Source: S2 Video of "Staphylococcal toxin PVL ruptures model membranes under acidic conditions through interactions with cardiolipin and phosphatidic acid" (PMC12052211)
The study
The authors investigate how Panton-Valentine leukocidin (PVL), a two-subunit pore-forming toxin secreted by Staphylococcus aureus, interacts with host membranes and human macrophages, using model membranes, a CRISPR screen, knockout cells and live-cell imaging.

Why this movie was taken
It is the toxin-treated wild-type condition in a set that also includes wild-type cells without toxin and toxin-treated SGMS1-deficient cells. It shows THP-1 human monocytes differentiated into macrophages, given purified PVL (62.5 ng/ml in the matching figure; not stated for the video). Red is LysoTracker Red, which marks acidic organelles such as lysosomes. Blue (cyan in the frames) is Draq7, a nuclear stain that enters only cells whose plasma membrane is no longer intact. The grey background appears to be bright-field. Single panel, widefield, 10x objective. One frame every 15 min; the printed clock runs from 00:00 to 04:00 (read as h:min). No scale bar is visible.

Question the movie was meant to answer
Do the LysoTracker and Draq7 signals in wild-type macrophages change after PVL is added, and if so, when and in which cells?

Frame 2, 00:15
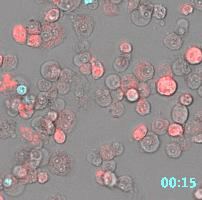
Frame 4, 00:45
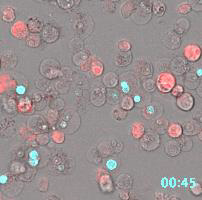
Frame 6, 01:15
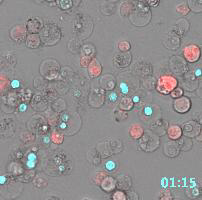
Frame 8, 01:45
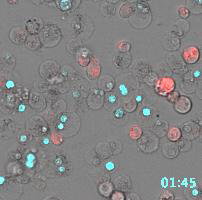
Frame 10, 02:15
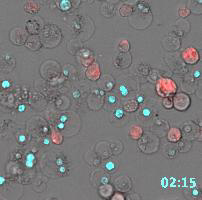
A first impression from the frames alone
An acidic survivor may drag a dead cell's nucleus as it withdraws. Seen: this cell stays spread and LysoTracker-bright while nearly all other spread cells lose acidity. From about 00:45 to 02:15 it recedes over the field edge, and the Draq7 nucleus touching it moves the same way by more than its own diameter. A labelled nucleus just below and the bright lower-central nucleus barely move, so stage drift does not explain it. Inference: the survivor has gripped or tethered the corpse and is pulling it. The notes record only survivor-corpse contacts without visible consequence, so this would be the clearest sign of corpse handling after PVL. Alternatives are a shrinking remnant or pushing by the swelling left cluster.

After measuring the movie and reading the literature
Dead cell follows a retreating live macrophage
In a toxin-treated culture, one dead cell's nucleus travels about two of its own diameters alongside a retreating macrophage that still has acidic lysosomes, while dead nuclei elsewhere stay put; single dead cells close to live macrophages are displaced in the untreated and toxin-resistant cultures too.

First, what could not be tested: whether the two cells really touch, what the macrophage does outside the crop, and whether it pulls. Colour is stored in 4-px blocks, no wider field is published, and there is no actin or membrane label.

What is seen is one pair. A Draq7-labelled nucleus at the left edge lies beside a triangular, LysoTracker-bright macrophage. Both are still until 00:45; then the macrophage's edge recedes out of the field and the nucleus moves with it, from x = 20 to x = 5 by 02:15, and on to about 2 by 02:45, in all about 24 um or two nuclear diameters. It is the only one of 19 tracked nuclei in this movie to move a full diameter after drift correction (17.5 px; next 6.6). Its distance to the acidic edge stays between 5 and 8 px while that edge is visible. Drift and pushing by the swollen cluster do not fit.

Passive carriage of a stuck corpse by a retracting or moving cell is the simplest account (inferred). In frame 1 a rounded cell already sits at the macrophage's tip. But the macrophage's red falls from 70 to 48 as it leaves, so it may be contracting as it sickens, and the last part of the path has no visible partner.

The other movies argue against a toxin-specific act. Across four movies, 5 of 9 dead nuclei near acidic cells moved at least one diameter, against 1 of 22 others. These include 2 of 2 in the untreated culture, 1 of 4 and 1 of 1 in the two toxin-treated SGMS1-deficient clones. The numbers are small, the threshold was chosen afterwards, and motility differs between movies. Four of nine near nuclei stayed put, including the only other one in this movie, so closeness is not enough. Co-movement with a receding edge was measured only in S2.

The paper does not report this. Fig 4B shows the same crop as three stills, S12A the controls as stills, the text discusses only acid loss before Draq7 entry, and both reviewer-comment files gave no match to the searched terms. Astrocytes are known to drag dead cells before engulfing them (PMC3312890), and microglia carry engulfed neurons to the soma (PMC9674339). What remains new is only the setting, in a single pair. A wider field at 1-2 min intervals with membrane and actin labels would separate carriage from active handling.

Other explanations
1) Active corpse handling (grip, drag, early efferocytosis), about 0.12. For: in S1 a Draq7 body enters a live cluster and spreads or fades. Against: no cup or uptake is seen; the nucleus stays bright to 04:00 at the field edge. 
2) The acidic cell is dying and contracting, and the corpse follows its edge, about 0.13. For: its red falls 70 to 48 while a survivor at (190,52) stays at 94-128. Against: much of the cell has left the field, so its mean is biased. 
3) Pushing by the changing left cluster, about 0.05. For: the nucleus rises 5-6 px in f4-6. Against: afterwards it goes purely leftward across the top of the cluster; the nucleus at the cluster's lower edge moves 1.6 px. 
4) Chance or fluid flow, about 0.03: 0 of 17 far nuclei in S2 move 9 px. 
5) Stage drift or tracking swap, about 0.02: excluded by registration, reference nuclei and mostly 2-4 px steps, the largest about 4.2 px.

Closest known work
Nearest: PMC3312890 (opened): astrocytes adhere to dead cells with their processes and drag them to the cell body in time-lapse, then engulf them. Same: a live cell moves a dead cell it touches. Differs: astrocytes, scratch injury, engulfment proved. 
PMC9674339 (opened): zebrafish microglia form phagosomes at branch tips and transport them to the soma. Differs: internalised cargo, in vivo. 
PMC13117700 (opened): macrophage extension and retraction coupled to migration on opsonised needles. Differs: artificial target. 
Abstract only, not opened: PMC7612538 (Drosophila macrophage corpse clearance), PMC3791455 (macrophages lift surface-bound bacteria), PMC5064327 (alpha toxin impairs efferocytosis). 
Left as new: only the setting, one PVL-treated culture and one pair. My searches found no report of it, which is weak evidence of absence.

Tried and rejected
Stage drift: rejected. 
General link of nearness and movement within S2: not found; 1 of 2 near nuclei moved, and in the per-frame test 5 of 14 near entries are this nucleus, medians 1.8 against 1.3 px. 
My first statement that the controls move 'just as far' was based on hand-picked top movers. Unselected tracking narrows it: S1 21.1 and 12.5 px, S3 one of four near tracks (18.9; others 3.9-4.8), S4 11.5 px, smaller than S2. 
S6 tracks: rejected (bacterial overgrowth, no drift correction). 
Back-step at f12-13 as tension recoil: not claimed; nucleus clipped and partner out of view.

